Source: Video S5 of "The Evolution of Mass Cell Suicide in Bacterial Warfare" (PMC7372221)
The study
The authors use fluorescence reporters and time-lapse microscopy to follow how individual Escherichia coli cells that carry a colicin (protein toxin) plasmid respond to a DNA-damaging colicin from another strain. Colicin E2 producers can release their toxin through a dedicated lysis protein.

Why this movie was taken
To follow cells where toxin levels can vary in time and space. A thin monolayer colony of the focal strain (BZB1011 ColE2 pUA66-PcolE2::gfp) was spotted on LB agar with propidium iodide (PI), at 37 °C, about 1 mm from a competitor producing colicin E8, a DNase. The competitor colony is just outside the field, to the left. Single panel, 20x objective: bright field (grey), GFP (green, activity of the colicin E2 promoter) and PI (magenta, DNA stain entering cells with a permeabilised membrane, used as the lysis readout). The printed clock runs from 00:00 to 04:05 h, about 5 min per frame (the legend says 10 min). Scale bar 100 µm.

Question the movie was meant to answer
Do cells near the colony edge show promoter activity, PI signal or division over time, and does this depend on position?

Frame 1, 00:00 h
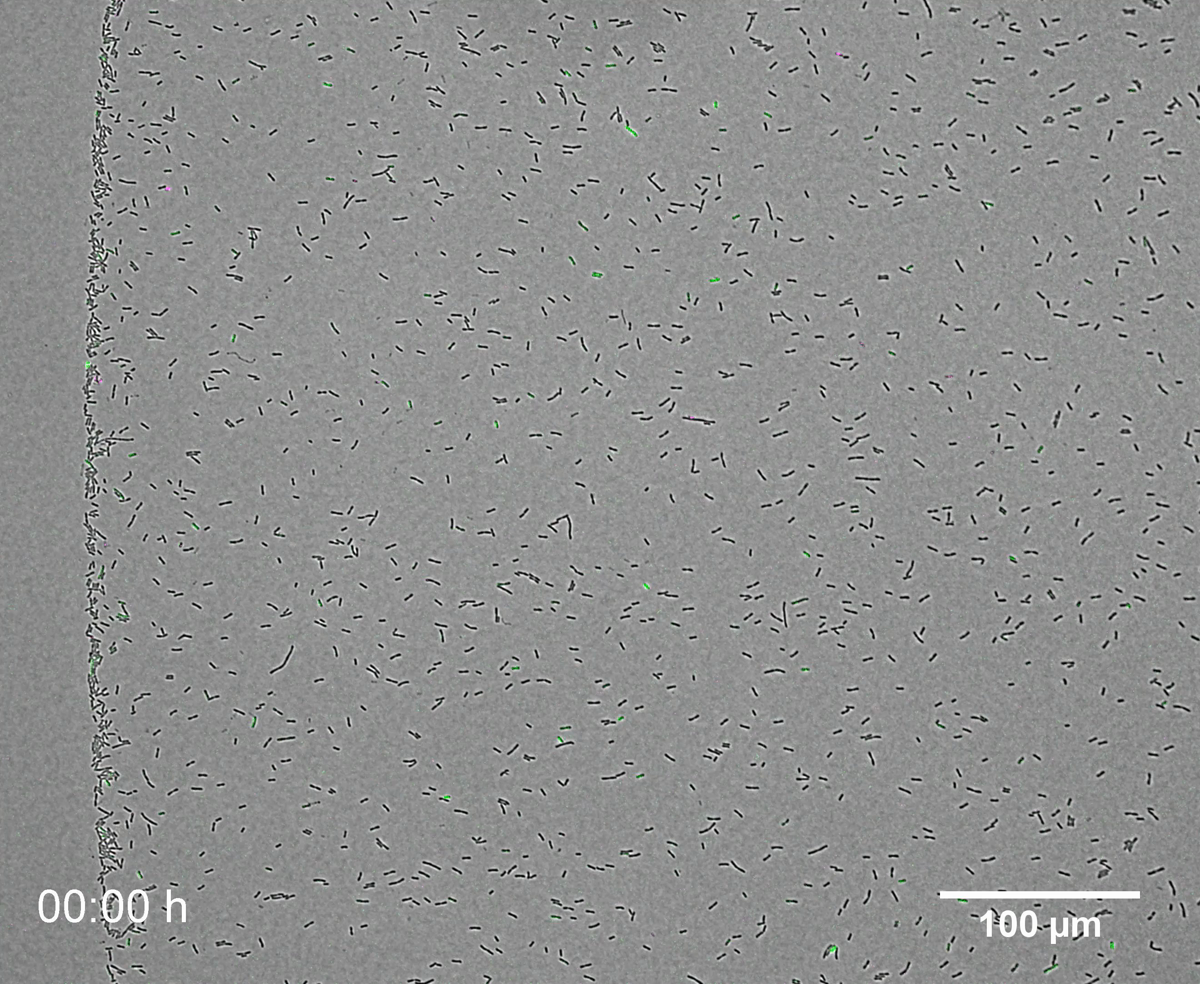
The focal *E. coli* carry ColE2, a plasmid encoding the DNase colicin E2, its immunity protein and a lysis protein that bursts the producer to release toxin. From other work, LexA normally represses this operon; when DNA is damaged, activated RecA triggers LexA self-cleavage and the SOS response opens the promoter. GFP reports that promoter, while PI reports cells whose membrane has failed. Colicin E8, arriving by diffusion from the neighbouring colony, enters through the same BtuB receptor and Tol route as E2, and the E2 immunity protein is expected to protect poorly against it. The experiment asks whether cells sense this damage and answer with their own toxin, and whether those nearest the competitor do so first.

At present the population is mostly uninduced and intact. Cells lie as separate short rods or small groups, packed tightly only along the colony margin, probably where the drying drop deposited them. A small minority express GFP, scattered from the margin deep into the interior with no obvious bias toward the competitor, which fits sporadic, spontaneous SOS induction better than incoming toxin. PI marks only a few cells, so lysis is rare. A few elongated cells may have delayed division, another SOS effect, but one frame cannot show that.

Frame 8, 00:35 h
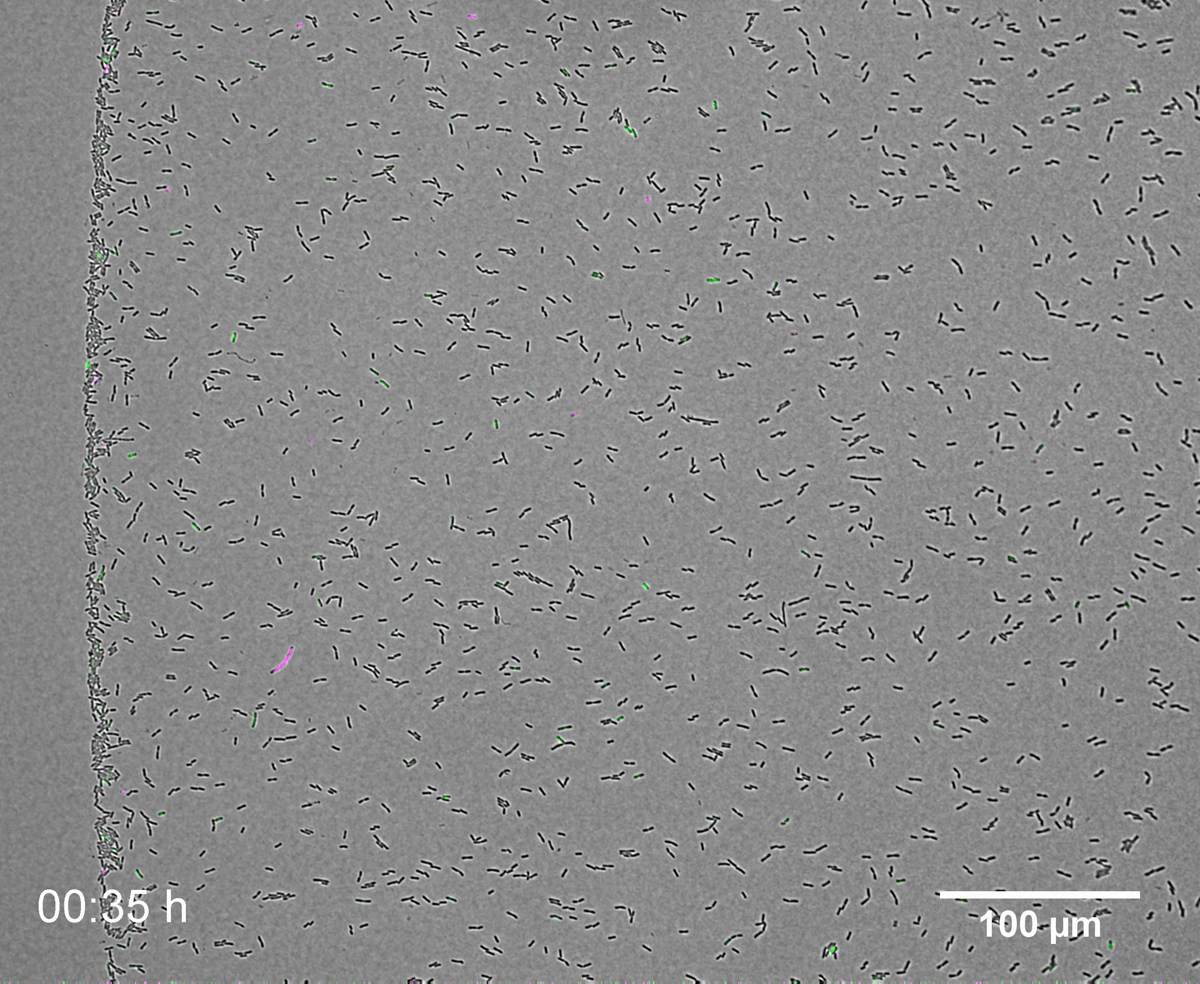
The population is growing: rods across the whole field have elongated, their outline area rising by about a fifth, and some that were constricted at the start are now two daughters lying end to end or slipping past each other. This is slow for *E. coli* on LB at 37 °C, at a pace that would take roughly two hours to double, so the cells are probably still adapting after spotting, but they have left complete lag. Growth is, if anything, slightly faster in the deep interior. The margin itself has not advanced.

The clearest death is that of one long filament some way inside the margin. It stayed intact and PI-negative through 00:25 and was strongly PI-labelled along its length by 00:30, so its envelope failed within minutes and PI reached its DNA. It showed no clear GFP beforehand, which argues against ordinary ColE2-driven lysis, where promoter activity should come first. It was already filamentous at the start, so older damage or a division defect is likelier than newly arrived E8.

A few other small PI-positive cells or remnants appear. GFP is still confined to a scattered minority, with only a faint first rise in some rods of the nearer half by 00:35, so no convincing wave of induction has begun.

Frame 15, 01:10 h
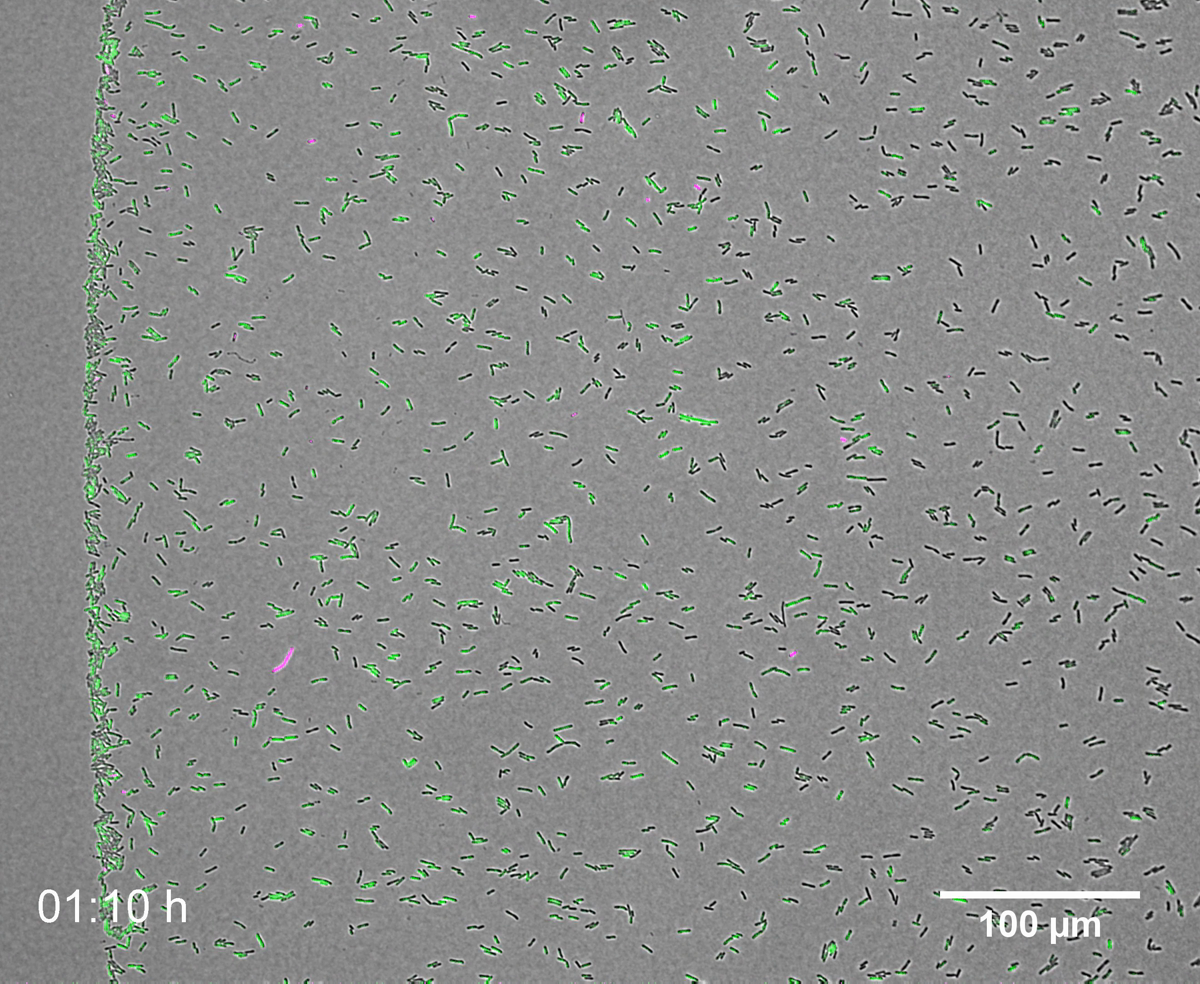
The cells in the nearer half of the field are now switching on their colicin operon en masse, the first sign that incoming toxin is being sensed. GFP climbs above the sporadic background from about 00:40-00:45, then spreads to many more cells and brightens through 01:10. By then more than half of the cell area from the margin to mid-field is labelled, but less than a fifth in the far interior, as expected if E8 diffuses in and its DNA breaks trigger SOS. Exit from lag would not readily explain this, because cells have been growing at every position. The response is a shallow gradient rather than a sharp front: onset is nearly simultaneous from the margin to mid-field, and neighbours differ, probably through variable toxin uptake, damage or repressor levels. Promoter opening must precede visible GFP by the time needed for synthesis and maturation.

Mass lysis has not followed. Among the few new PI-positive cells are rods that were early or sporadic GFP expressers, a first hint that promoter activity leads to lysis.

Meanwhile the rods keep growing, to about 1.4-1.5 times their starting area, and many in both the nearer region and the interior have visibly divided into paired daughters. SOS division arrest has therefore not yet stopped the population, although some rods have lengthened without dividing.

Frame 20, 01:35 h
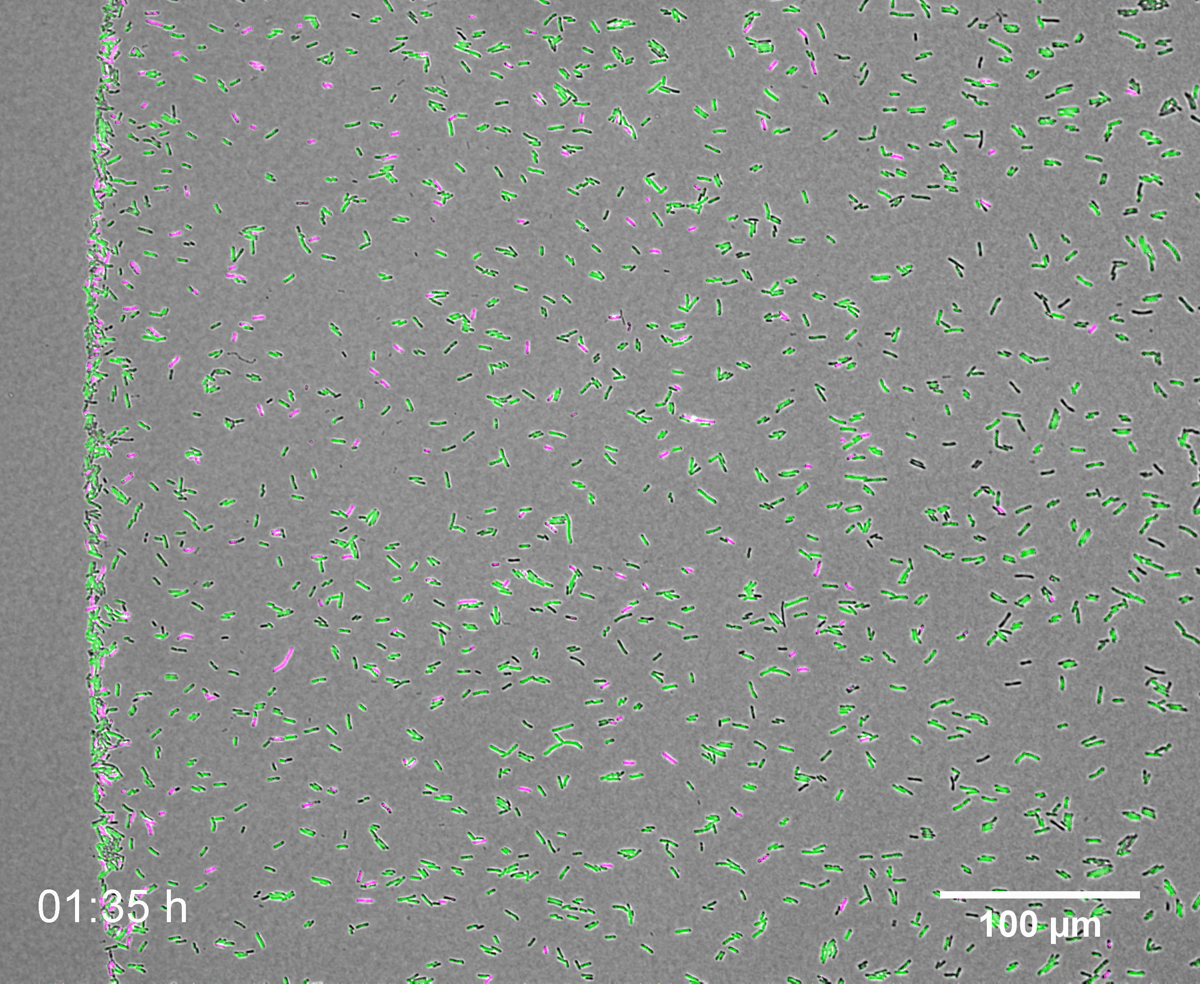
The competitor-facing cells are moving from switching on the colicin operon to bursting, while induction sweeps on into the far interior. PI-positive cells start to accumulate around 01:20-01:25 and rise sharply by 01:30-01:35, mostly along the margin and through the nearer half to two-thirds, with few in the deepest region. There, most rods were dark at 01:10 and now express GFP, so the induction gradient is flattening as E8 probably reaches further in.

In cells that have lysed so far, PI trails visible GFP by roughly 30-45 minutes, in the same spatial order. Several cells that were GFP-bright at 01:10, including the bright elongated pair near mid-field, are now PI-positive. This fits lysis protein building up until the envelope fails, which would release E2. In models of this operon, the RNA-binding protein CsrA holds back lysis-gene translation and imposes a delay of about 40 minutes (PMC5157957). Direct killing by E8 is a weaker explanation: a DNase does not itself open membranes, and in the authors' movie of plasmid-free cells given E8, most induce GFP and lengthen without becoming PI-positive.

Most induced cells remain intact, so timing varies between neighbours. Growth now differs with position: intact rods nearest the competitor have stopped enlarging, while those farther in have gained some 10-20% in area since 01:10. Earlier damage probably halts growth first, though competition for nutrients could contribute. The margin has not advanced.

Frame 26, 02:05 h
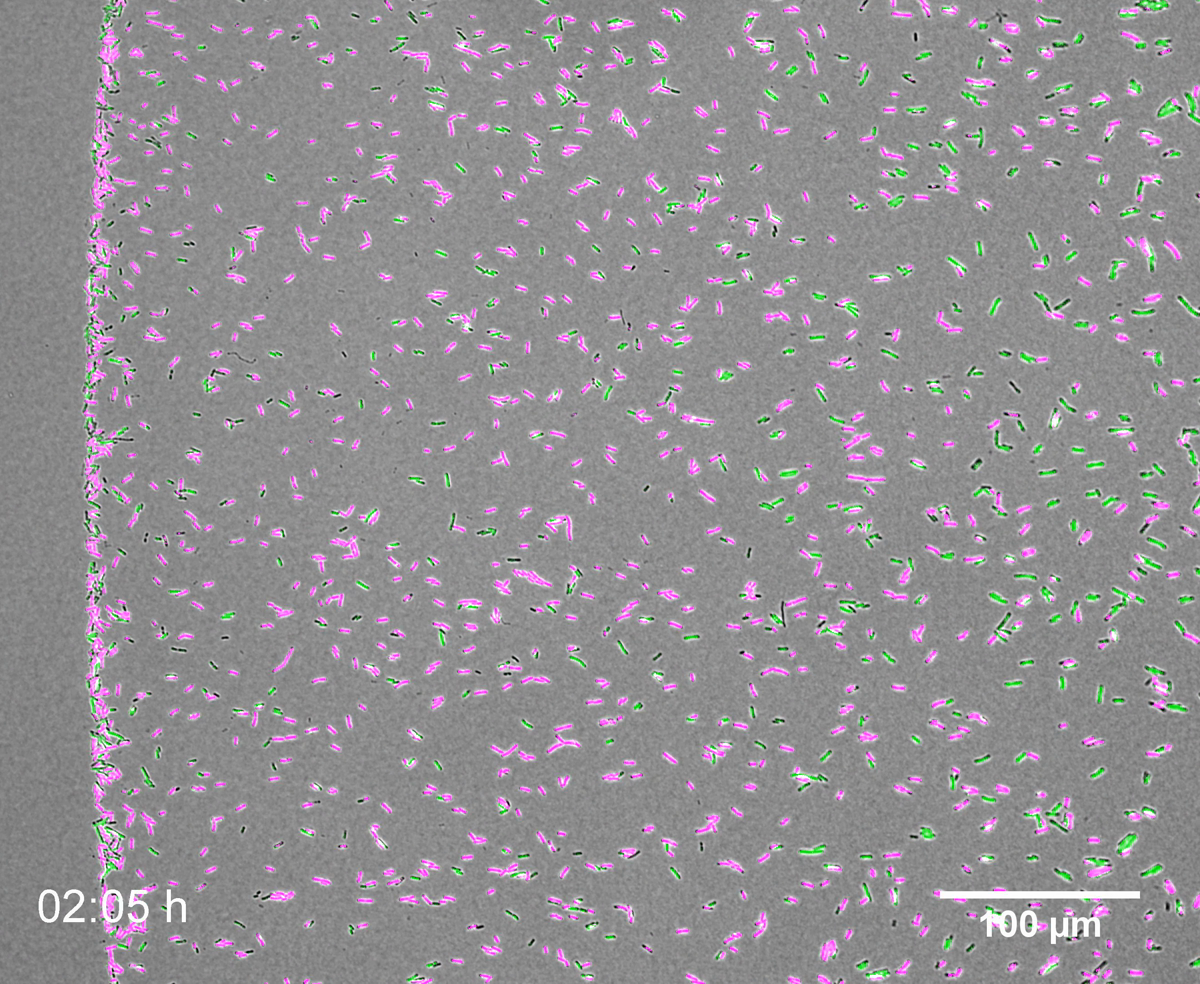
Colicin operon induction is now ending in mass self-lysis. PI-positive cells go from a minority at 01:35 to most of the population between the margin and roughly two-thirds of the way in, with the steepest rise between about 01:40 and 02:00. The deep interior follows later: its few remaining dark rods mostly switch on GFP by 01:50, and many neighbours that lit up earlier then become PI-positive. Individual rods, near or deep, typically take 40-45 minutes from visible GFP to PI. This repeated order strengthens the case for lysis protein acting after a build-up delay; in other work, it activates an outer-membrane phospholipase that makes the envelope leaky.

Individual cells pass from GFP to PI within a frame or two, some briefly carrying both, so GFP probably escapes as the membrane fails. Their rod outlines persist, indicating permeabilisation rather than disintegration. E2 should be escaping too, though it is unlabelled, and might reinforce induction in neighbours.

Some GFP-positive cells remain intact even near the margin, and a few rods stay dark, so the response is not fully synchronous. Interior rods still intact lengthen a little more until about 01:45, so growth there ends shortly before lysis.

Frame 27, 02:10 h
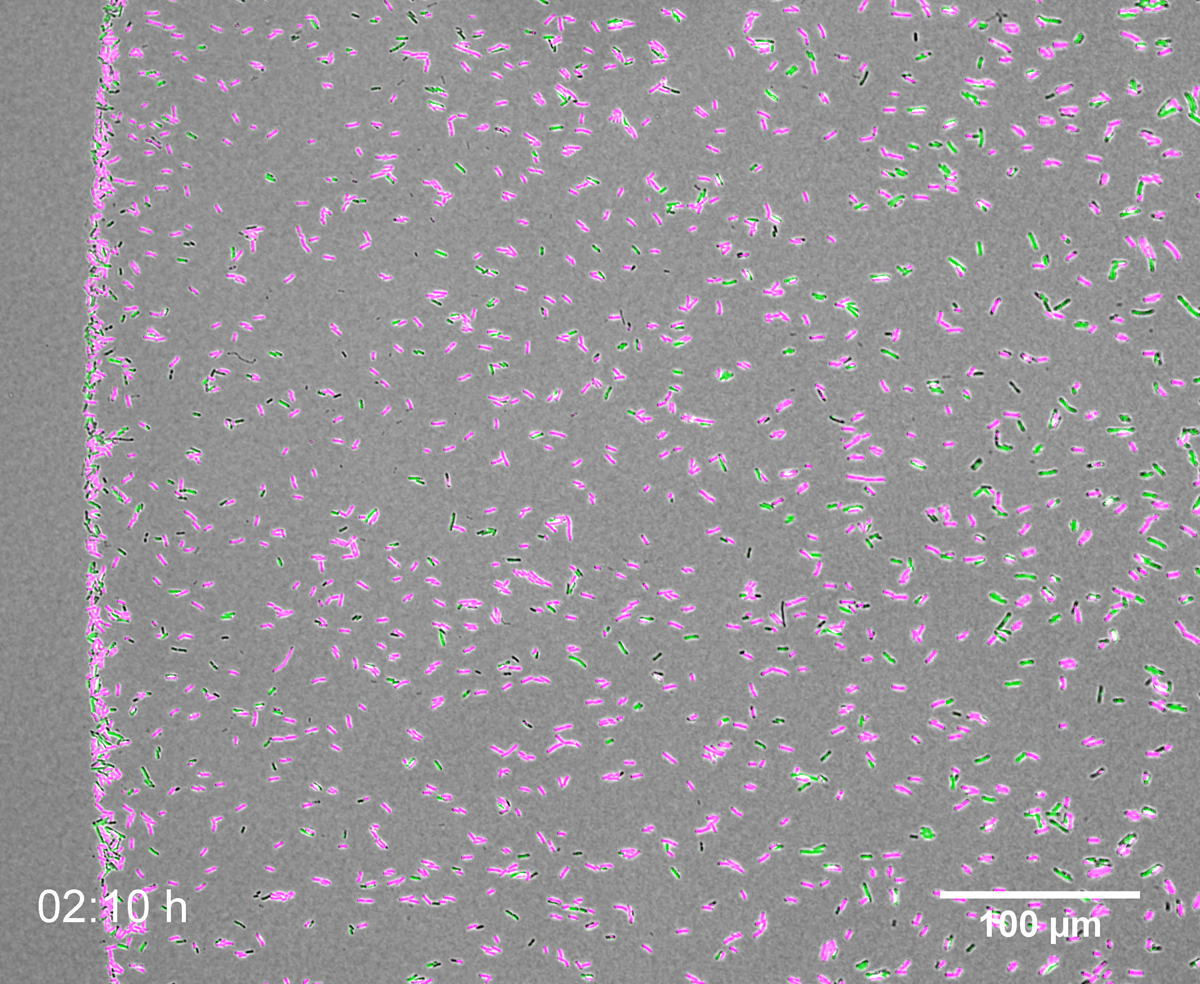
The lysis wave is now moving through the deep interior, while the region nearer the competitor changes little because most of its cells have already burst. In these five minutes, many interior cells that were GFP-bright and PI-negative lose GFP and become PI-positive, as expected if lysis protein is reaching its threshold there later because induction began later.

Several cells also show an intermediate state: a few interior rods with strong GFP at 02:05 are now dark, with little or no PI, but keep their outlines. GFP loss this fast is unlikely to be degradation or dilution, since the cells have not divided. The envelope has probably already failed and let GFP out, with PI still building up on the DNA. E2, a larger protein in complex with its immunity protein, may be leaving too, but that is not visible.

Some rods I called uninduced may therefore be recently emptied cells. Many interior cells still hold GFP, so lysis remains staggered between neighbours.

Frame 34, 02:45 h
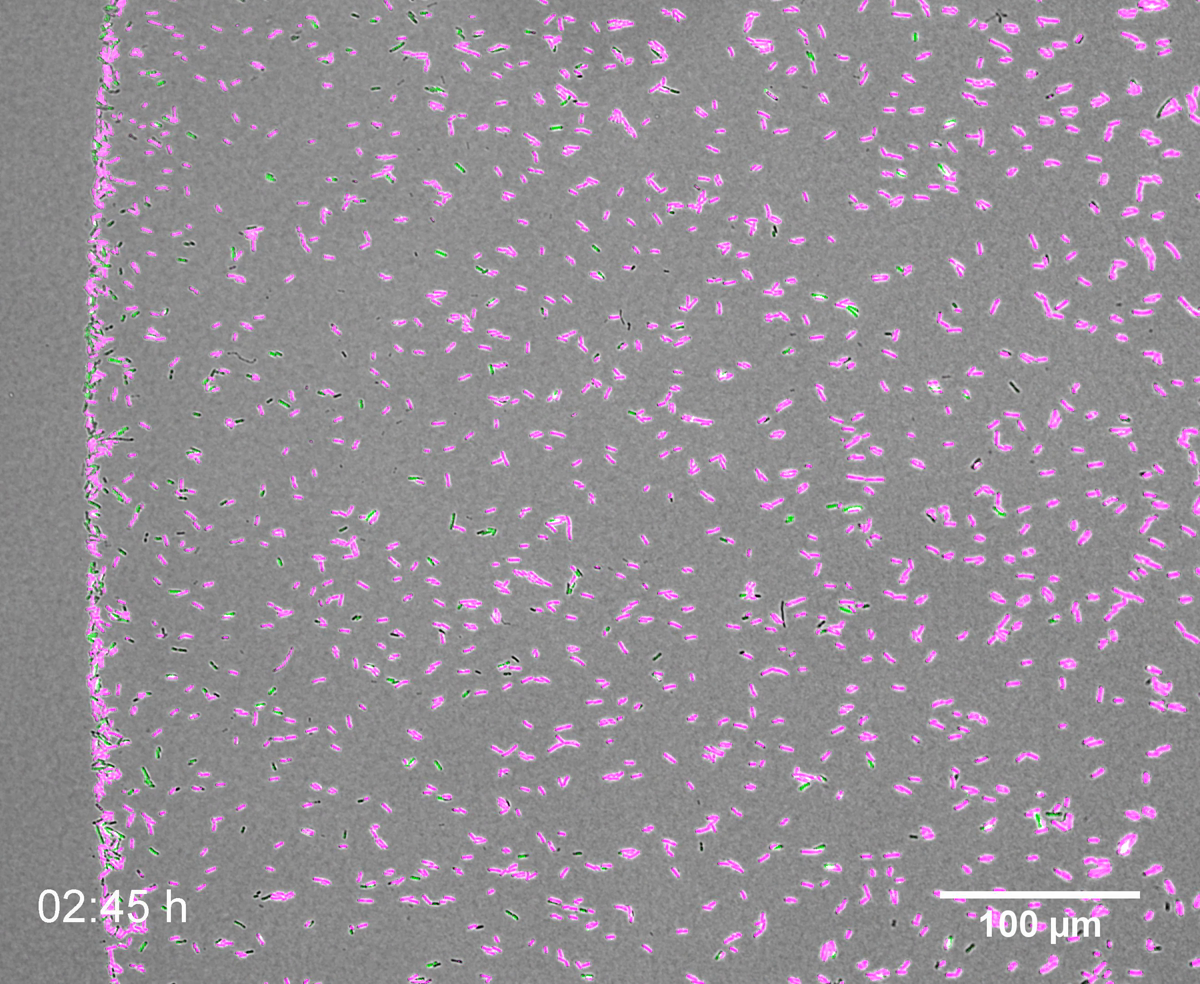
The lysis wave has run through the deep interior and is now nearly spent. Almost all the GFP-bright cells left there become PI-positive, mostly by 02:30, with only stragglers afterward. A few pass through the proposed intermediate state: a long cell at the far interior edge is brightly GFP-positive until 02:35, loses most GFP with patchy PI by 02:40 and is fully PI-positive by 02:45. Other dark rods from 02:10 have also gained PI, supporting GFP escape before obvious DNA staining, though some rods remain dark.

Position now matters in a new way. The interior lysed later but more completely, whereas toward the competitor a scattered minority keeps GFP and excludes PI. A few of these have lysed since 02:10, but most nearest the competitor persist, and their GFP is no longer rising. These cells may not simply be late: heavy early E8 damage could have crippled expression before enough lysis protein accumulated. Weak promoter activity is a poorer explanation for many of them, because their GFP is nearly as bright as in neighbours just before lysis; failed translation or activation of the lysis protein is still possible. Retained GFP shows an intact envelope, not viability. No regrowth, division or margin advance is visible.

